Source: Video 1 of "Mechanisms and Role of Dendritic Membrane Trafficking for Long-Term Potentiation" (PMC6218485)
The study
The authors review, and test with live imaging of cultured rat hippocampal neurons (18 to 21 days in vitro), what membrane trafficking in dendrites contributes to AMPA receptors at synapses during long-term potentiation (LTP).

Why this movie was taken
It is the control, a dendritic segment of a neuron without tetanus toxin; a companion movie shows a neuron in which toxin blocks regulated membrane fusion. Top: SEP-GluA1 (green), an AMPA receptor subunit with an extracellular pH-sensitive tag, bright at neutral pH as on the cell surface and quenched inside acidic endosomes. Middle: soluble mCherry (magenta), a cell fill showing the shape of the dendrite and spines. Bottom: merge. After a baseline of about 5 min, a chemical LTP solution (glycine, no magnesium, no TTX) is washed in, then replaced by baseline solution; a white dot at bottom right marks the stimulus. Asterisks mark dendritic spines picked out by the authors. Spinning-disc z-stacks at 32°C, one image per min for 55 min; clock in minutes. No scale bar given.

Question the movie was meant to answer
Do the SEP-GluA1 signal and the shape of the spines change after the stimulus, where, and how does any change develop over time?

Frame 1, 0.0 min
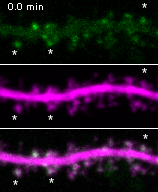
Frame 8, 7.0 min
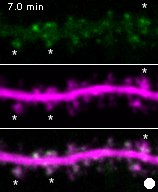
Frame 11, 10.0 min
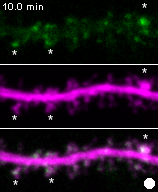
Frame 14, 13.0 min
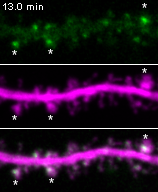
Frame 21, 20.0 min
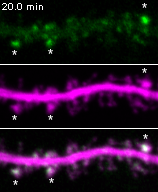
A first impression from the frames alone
The nearest neighbour loses head size and GluA1 as the third marked spine swells. Frames: at baseline this spine is one of the fuller and more receptor-rich heads, comparable to or stronger than the third marked spine. Between 6 and 10 min its head becomes smaller and its SEP-GluA1 fainter, while the third swells and brightens. It later persists as a smaller head with variable receptor. The notes describe dimming of two other spines but not this adjacent one. Knowledge: spines close to potentiated synapses can shrink or weaken in other preparations. Inference: competition for receptors or actin regulators, or local spread of a depressing signal. The field-wide receptor dip during the stimulus explains part of the dimming, but it would not shrink mCherry.

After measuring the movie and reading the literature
A shrinking spine, but not a neighbour effect
A spine next to one that swells after the stimulus really does get smaller and dimmer, but 11 of the 15 other unmarked spines on that stretch also shrink for a few minutes, near or far, so the movie does not show that the swelling spine took anything from its neighbour.

What could not be tested comes first: there is no unstimulated dendrite, and no movie in which a single spine was stimulated. Cause is therefore open, and the claim covers one dendrite, with one toxin-expressing dendrite for comparison.

The loss itself is real in the one spine described. Its cell fill falls to 0.59 of baseline at 8-9 min, against a baseline SD of 0.06, and stays at 0.68-0.75; its SEP-GluA1 falls to 0.69-0.80 in frames 9-12. Drift, shaft intensity and sharpness are steady, though the head may have turned.

The neighbour interpretation fails its main test. Of the 15 other unmarked spines 11 also lose more than 15% in frames 9-13 and 2 grow. N lies 0.63 SD below their mean. L71 and L101, well clear of the shaft and far from the growing spine, lose as much. Shrinkage is unrelated to distance from the growing spine (rho -0.07) or from marked spines (rho -0.14). In Video 2, 10 non-growing spines show no relation to distance from 4 growers (rho 0.02). These tests would find a strong effect but not a weak one: power is 45% at rho 0.5.

The alternative also has limits. Tested as a group, the other spines' loss is p 0.055. Without chosen boxes, off-shaft cell fill falls only 13% in Video 1, and pixels chosen for brightness at baseline fall more than those chosen at the end, so box choice inflates the loss. N loses 32% and, unlike the field, which returns to 0.96, does not recover. The general dip thus explains under half of N's loss. The rest is like that of a few distant spines and may be reorientation or ordinary shrinkage. The dip is tied to stimulation in time: 12 of 16 spines in that window against 1-5 of 16 in windows starting 4 min or more later, and Video 2 shows it too, to 0.70. Its cause, biological or from washing, is unknown.

Figures 1, 2, 3 and Supplementary Figure 1 do not show shrinking unmarked spines. The nearest paper, PMC4237958, reports that cultured hippocampal spines both grow and shrink within 10 min, with NMDA receptors driving both. Neighbour effects are known from uncaging at chosen spines (PMC10564986, PMC11365941), which can test what this movie cannot. Observation confirmed, proposed cause unsupported, interest low.

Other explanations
1. Competition or a local depressing signal from S3 (about 8%). For: proximity; steepest fall at frames 8-9 as S3 jumps; all 5 unmarked spines within about 20 px of S3, N included, are at or below 0.90 in frames 9-13; B1 rises to 1.62 at frame 7 and falls as S3 rises, and correlates negatively with S3 afterwards (-0.68). Against: the other 4 of these 5 recover to 0.98 or more by the end (B3 only late); no distance relation; N and S3 do not trade after frame 8 (levels +0.25, differences +0.05); distant L71 and L101 anticorrelate with S3 over the movie more strongly (-0.79, -0.73) than N (-0.55). 2. Rotation, tilt or position of this head in the stack (about 25%). For: solution is exchanged at this time; both colours fall; the loss is partial and persistent. Against: shaft, drift and sharpness steady; 5 micrometre z-stacks were taken, which makes simple defocus less likely but does not exclude reorientation. 3. Bleaching (about 1%): shaft does not fall and field recovers. My earlier support for this, the mean over baseline-spine pixels (1.02-1.07), included the growing marked spines and is replaced by a check. 4. Acid quenching of green cannot lower mCherry. Unmarked spines have median green 0.93 in frames 9-13, 7 of 15 below 0.85, so green loss is less general than mCherry loss.

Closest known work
Nearest: PMC4237958 (passages opened): cultured hippocampal neurons, 1421 spines from 20 neurons; over 10 min 13% shrink and 19% grow by more than 25% at rest, and NMDA receptor activation is said to drive rapid increases and decreases. Same: spines shrink and grow side by side in minutes. Differs: mouse, no glycine stimulus, no GluA1. Left as new here: at most a brief dip in cell fill of most unmarked spines at the stimulus, in two dendrites, uncontrolled. PMC4031140 (passages opened): chemical LTP enlarges a subset of small spines, large ones unchanged against controls; no neighbours analysed in the passages read. PMC10564986 and PMC11365941 (passages opened): uncaging at chosen spines alters neighbours, and competition is modelled; the latter cites depression of an unstimulated spine within a potentiated cluster through calcineurin. Differs: local input, whereas here the whole dendrite is stimulated. PMC9558009 (abstract only): bath NMDA causes F-actin loss in spines; a lead only.

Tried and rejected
Drift, repeats, saturation, bleaching and defocus as full explanations; choice of box; distance from S3 and from marked spines, and in Video 2 from growers; baseline size as predictor (rho about -0.2, p above 0.3); frame-by-frame exchange between N and S3. The first box-free mask failed and gave no numbers; it was rebuilt. U36 and U50 lie close to the saturated shaft and are less reliable; L71 and L101 are clear of it. N's early fall at frame 6 (0.89) is within 2 SD, so it does not show that N fell before S3 grew.

